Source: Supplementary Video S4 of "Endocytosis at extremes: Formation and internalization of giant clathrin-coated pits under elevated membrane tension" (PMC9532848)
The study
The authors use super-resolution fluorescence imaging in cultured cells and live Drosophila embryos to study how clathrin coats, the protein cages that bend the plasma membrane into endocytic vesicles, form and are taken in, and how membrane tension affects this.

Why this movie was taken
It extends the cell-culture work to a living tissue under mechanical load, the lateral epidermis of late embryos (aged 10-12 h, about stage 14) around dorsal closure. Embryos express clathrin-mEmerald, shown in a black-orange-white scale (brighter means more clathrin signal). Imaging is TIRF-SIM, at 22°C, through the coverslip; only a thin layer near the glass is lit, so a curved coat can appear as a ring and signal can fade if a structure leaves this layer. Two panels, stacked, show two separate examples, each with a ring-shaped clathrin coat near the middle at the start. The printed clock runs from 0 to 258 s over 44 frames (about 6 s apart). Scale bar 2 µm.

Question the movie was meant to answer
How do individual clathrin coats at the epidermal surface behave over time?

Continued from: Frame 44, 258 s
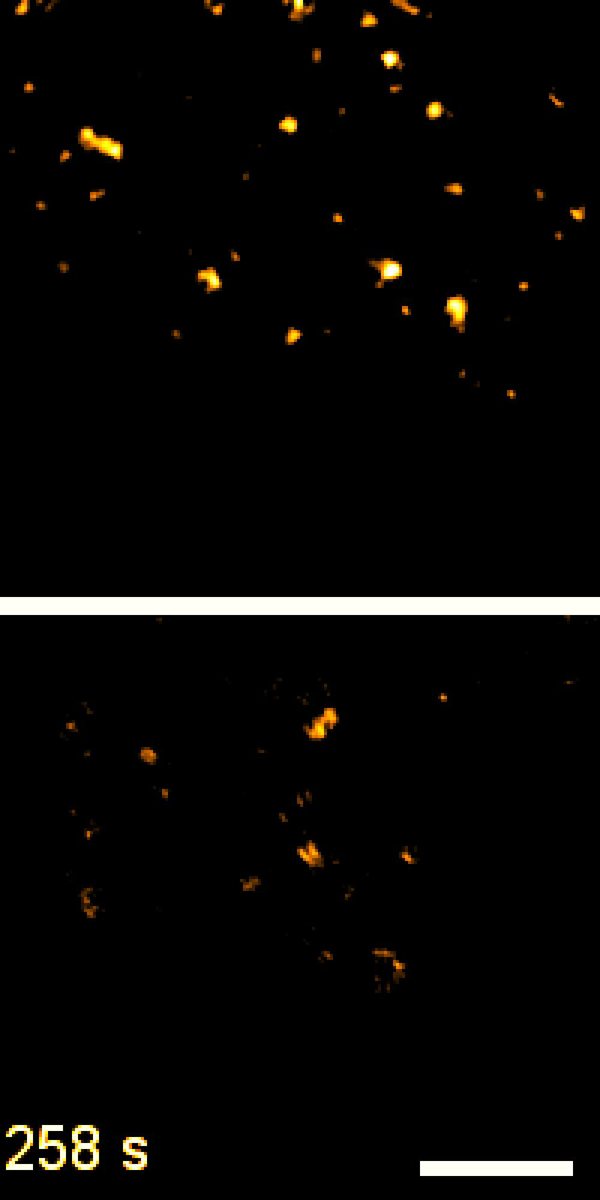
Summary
Epidermal cells assemble clathrin, through adaptors such as AP2, into membrane lattices that normally curve, pinch off by dynamin and uncoat. Clathrin-mEmerald showed many puncta and one unusually large ring in each field, about 0.8 µm wide in the upper and 0.6 µm in the lower.

The upper ring stayed about the same size for some 96 s while gaps opened and refilled, mostly on the same two flanks. It shifted about 0.2 µm at 96 s, split by 102 s and lost its outline by 108 s. Separate spots followed at 114–120 s; one held its place until 144 s, and clathrin reappeared there only at 168–180 s.

The lower ring stayed closed until 132 s. Its clathrin-poor centre then widened from about 0.16 µm at 126 s to 0.27 µm at 138 s as the rim thinned and beaded; the outline was lost by 156 s, with spots there until about 204 s. Neither re-formed by 258 s. About half of the puncta in the upper field lacked a match in place 6 s later, probably mostly moving endosomes, against about a fifth in the lower.

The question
The movie answers partly. Both large coats outlasted the 30–60 s typical of pits in cultured cells, and their observed minimum durations sit within the range of plaques there (mean about 270 s; PMC2731173). Those plaques move inward as a unit, whereas these came apart piecemeal: the upper at 102–120 s, the lower at 138–174 s.

Bleaching or slow focus change is real, because both fields fade by more than half. It does not explain the breakups. The upper coat lost about 60% of its signal in one step while the rest of its field lost a tenth. The lower faded in step with its neighbours or more slowly until 126 s, then lost about 70% by 168 s against a quarter elsewhere.

Scission, uncoating and tilting out of the lit layer cannot be separated. Two selected coats, without a tension measurement, cannot show how typical this is or whether tension causes it. In a companion recording of the lateral epidermis, one large ring was present in samples spanning about 700 s, so early breakup is not inevitable.

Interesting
The upper coat's gaps returned to the same two flanks for a minute, and the final split began beside one of them. This could mean patches linked by labile joints. Confidence is good for the recurrence and low for the mechanism. Faster imaging with AP2 and dynamin markers, plus FRAP on the rim, would separate exchange from budding.

The same coat shifted just before breaking while puncta stayed put. A local pull from the cortex might have ruptured it, but one event makes this a weak guess. Imaging actin with clathrin, then cutting the cortex or inhibiting Arp2/3, would test it.

The lower coat opened from its centre before its rim broke. Its crown may have risen farther from the glass, or the lattice may have dissolved outward; axial imaging with auxilin would decide.

Clathrin occupied some small sites in nearly every frame, including the punctum above the lower coat and two in the upper field. These could be stalled pits or hotspots reused by successive pits. Tracking with dynamin and a pH-sensitive cargo would distinguish them.

